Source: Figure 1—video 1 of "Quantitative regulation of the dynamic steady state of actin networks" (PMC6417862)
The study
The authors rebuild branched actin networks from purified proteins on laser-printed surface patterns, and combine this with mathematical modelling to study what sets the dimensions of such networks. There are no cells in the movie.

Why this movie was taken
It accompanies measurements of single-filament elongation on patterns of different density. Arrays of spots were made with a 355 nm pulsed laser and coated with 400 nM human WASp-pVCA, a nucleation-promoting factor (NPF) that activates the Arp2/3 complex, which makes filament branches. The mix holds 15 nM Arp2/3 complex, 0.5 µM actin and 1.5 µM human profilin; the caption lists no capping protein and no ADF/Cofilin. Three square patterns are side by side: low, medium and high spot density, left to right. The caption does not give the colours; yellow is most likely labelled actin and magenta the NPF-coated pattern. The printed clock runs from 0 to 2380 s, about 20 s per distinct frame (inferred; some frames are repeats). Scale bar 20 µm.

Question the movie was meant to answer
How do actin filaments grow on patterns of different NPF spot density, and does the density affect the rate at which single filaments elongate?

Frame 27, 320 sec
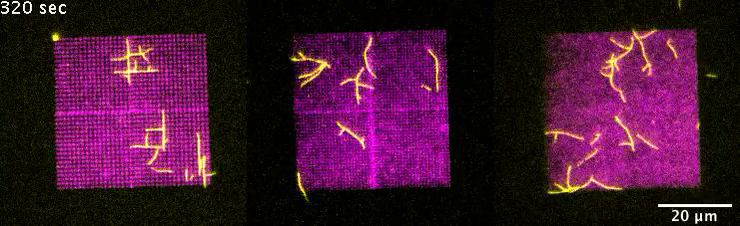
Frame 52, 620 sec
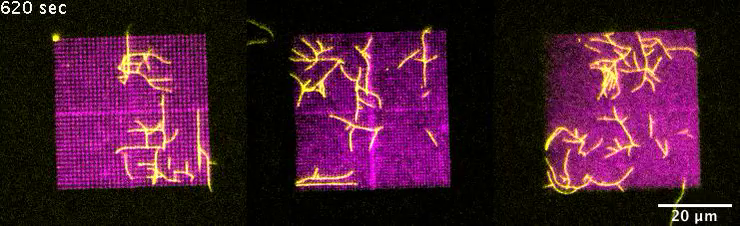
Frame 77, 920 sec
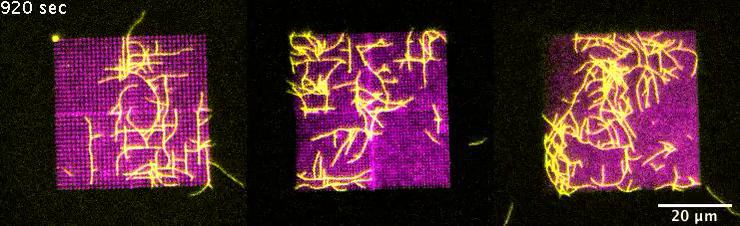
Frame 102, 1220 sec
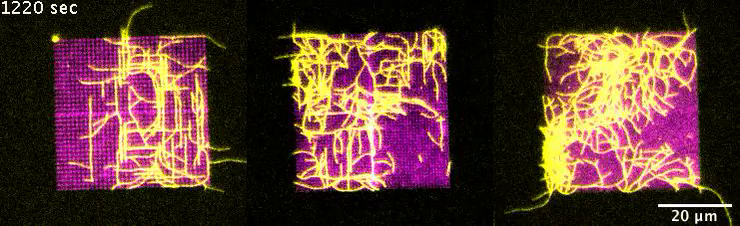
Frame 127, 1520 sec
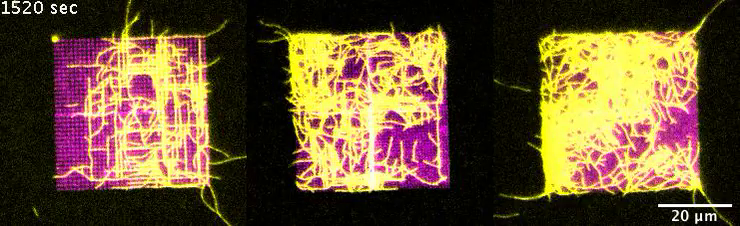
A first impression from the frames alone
Filaments follow the NPF spot rows in a graded way, overriding the usual branch angle. On the sparse pattern, filaments and side branches run along the two spot axes and meet near right angles as ladders and grids from about 140 s. By 1560-1760 s they form long parallel strands. Medium-pattern filaments do this less, and dense-pattern filaments curve freely. Earlier measurement at 600 s put about 72, 60 and 43% of filament length within 15 degrees of the rows (33% by chance). Arp2/3 branches normally leave at about 70 degrees, so branches are probably bent, pivoted or selectively captured by repeated NPF contacts. Spot spacing would then set network architecture as well as nucleation. The alignment is seen; the mechanism is inferred.

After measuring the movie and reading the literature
Actin filaments settle onto rows of activator spots
In one movie, single actin filaments growing over a square grid of activator spots about 1.2 micrometres apart lie directly on the rows and columns of spots, less so at 0.8 micrometre spacing and not measurably on the densest pattern; side branches may also be turned from about 70 degrees towards a right angle, but that part is weaker.

Filaments growing over a surface should point any way they like. On the sparse spot pattern they do not. Over the first 600 s, 66% of filament pixels lie within 15 degrees of the spot axes, against 48% on the medium pattern and 33%, chance, on the dense one. The sparse preference follows the lattice, tilted 1.7 degrees from the camera, not the pixel axes.

Position is the stronger evidence. Of row-parallel segment-frames, 401 of 411 on the sparse and 227 of 275 on the medium pattern are centred on a spot row. Fake segments placed at random on the same background score 190 of 357 and 182 of 356, so colour bleed does not explain it. These are repeated views of fewer filaments, in one movie with one array per density. Two other movies do not resolve filaments.

The hold is reversible: filaments swing off and return, and two hand-chosen filaments made three row changes. How often filaments hop was not established, because identities were not tracked.

Branch angles are less secure. Junction medians are 80 degrees on sparse, 73 on medium and 69 on dense patterns. Resampling whole junction tracks gives 73-84, 66-80 and 63-72, so sparse and dense barely separate, and 23 of 62 sparse tracks reach 80 degrees against 13 of 69 dense. One branch clearly emerges obliquely and swings between oblique and column positions. But of ten short sparse branches followed from first sight, only four went from off-row to on-row; six were already on a row, and the median angle fell from 86 to 74. Longer branches are better aligned on the sparse pattern, yet dense branches show a rise with length too. "Overriding the usual branch angle" is therefore likely as a shift, not shown as pivoting.

The best explanation, inferred, is that each spot holds filaments side-on by weak links and rows offer most contacts. Surface pVCA with Arp2/3 can bind filament sides briefly, but sticky laser-treated spots remain possible. Spacing, mean density and continuity vary together, so spacing as the cause is untested. The needed controls (rotated, hexagonal or random spots, non-NPF coating, no Arp2/3) are not available.

The source paper uses the movie for elongation rate and reports no alignment. Its authors' earlier paper hypothesised that spot distance sets filament orientation and tethering in bulk networks. What remains new is direct registry of single filaments on spot rows, graded over three patterns; ten searches found no earlier report.

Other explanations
1. Camera, pixel or codec artefact (<2%): peaks follow the tilted lattice; dense is isotropic and off-pattern near it.
2. Magenta bleed pulling ridge centres onto spots (<3% as whole explanation): real but small, fakes 51-53% on rows and R up to 0.30, against 82-98% and R 0.47-0.79.
3. Filaments only start at spots, with no side holding (about 5%): whole lengths sit on rows, unbranched ones too, and filaments return after leaving.
4. Barbed-end capture by pVCA WH2 alone (about 5%): known, but holding one end leaves direction free.
5. Non-specific stickiness or topography of ablated PEG, with crowding (about 35% as the main holding force): not separable; no uncoated spots are shown.
6. Branch-angle shift produced by unrelated filaments crossing on a grid, or by selection of branches already along rows (about 40% as main cause). For: 6 of 10 short sparse branches were on-row at first sight. Against: 4 of 10 began off-row, and one branch is seen swinging.
7. Lower NPF density, not spacing, gives the gradient: cannot by itself explain registry on spot rows, but cannot be excluded for the difference between patterns.

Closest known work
NEAREST: PMC5608943 (opened), same group, same laser-spot method. Same: 300 nm spots; it hypothesises that spot distance controls filament orientation and density of tethering in the network. Differs: inferred from bulk network growth; passages read show no single filaments on rows. Its supplementary movies could not be viewed and may show the same. LEFT AS NEW: direct registry of single filaments on spot rows and its grading across three patterns.
PMC4446331 (opened): square and diamond dotted NPF patterns organize networks; explained by filament-filament forces and primers, not pinning on rows.
PMC5753033 (opened): WAVE1 squares, WH2 tethering of barbed ends, homogeneous coating.
PMC3762362 (opened): VCA/Arp2/3 binds filament sides transiently; possible linker, no lattice.
PMC10152144 (abstract only): VCA motifs destabilize branches.

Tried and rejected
Checked and excluded: camera axes, detector bias, colour bleed, edge effects, repeated frames, drift (about 2.5 px over the movie; registry used early frames only).
Dropped or narrowed after testing: (a) alignment starting near 140 s or building up: present from frame 1, slowly falling; (b) general oblique birth then rotation: 4 of 10 sparse short branches, 1 of 8 medium, 4 of 19 dense; (c) length-dependent alignment as a sign of capture: dense branches show a rise too; (d) frequent one-row hops: only 9 of 192 sparse matches are one row away, identities unchecked; (e) strong diagonal alignment: R 0.18-0.19 sparse; medium diagonal phase near 180 deg with R 0.08-0.22, unexplained.
Branch births below about 0.5 um are near the resolution limit, and late frames are too crowded to trace.

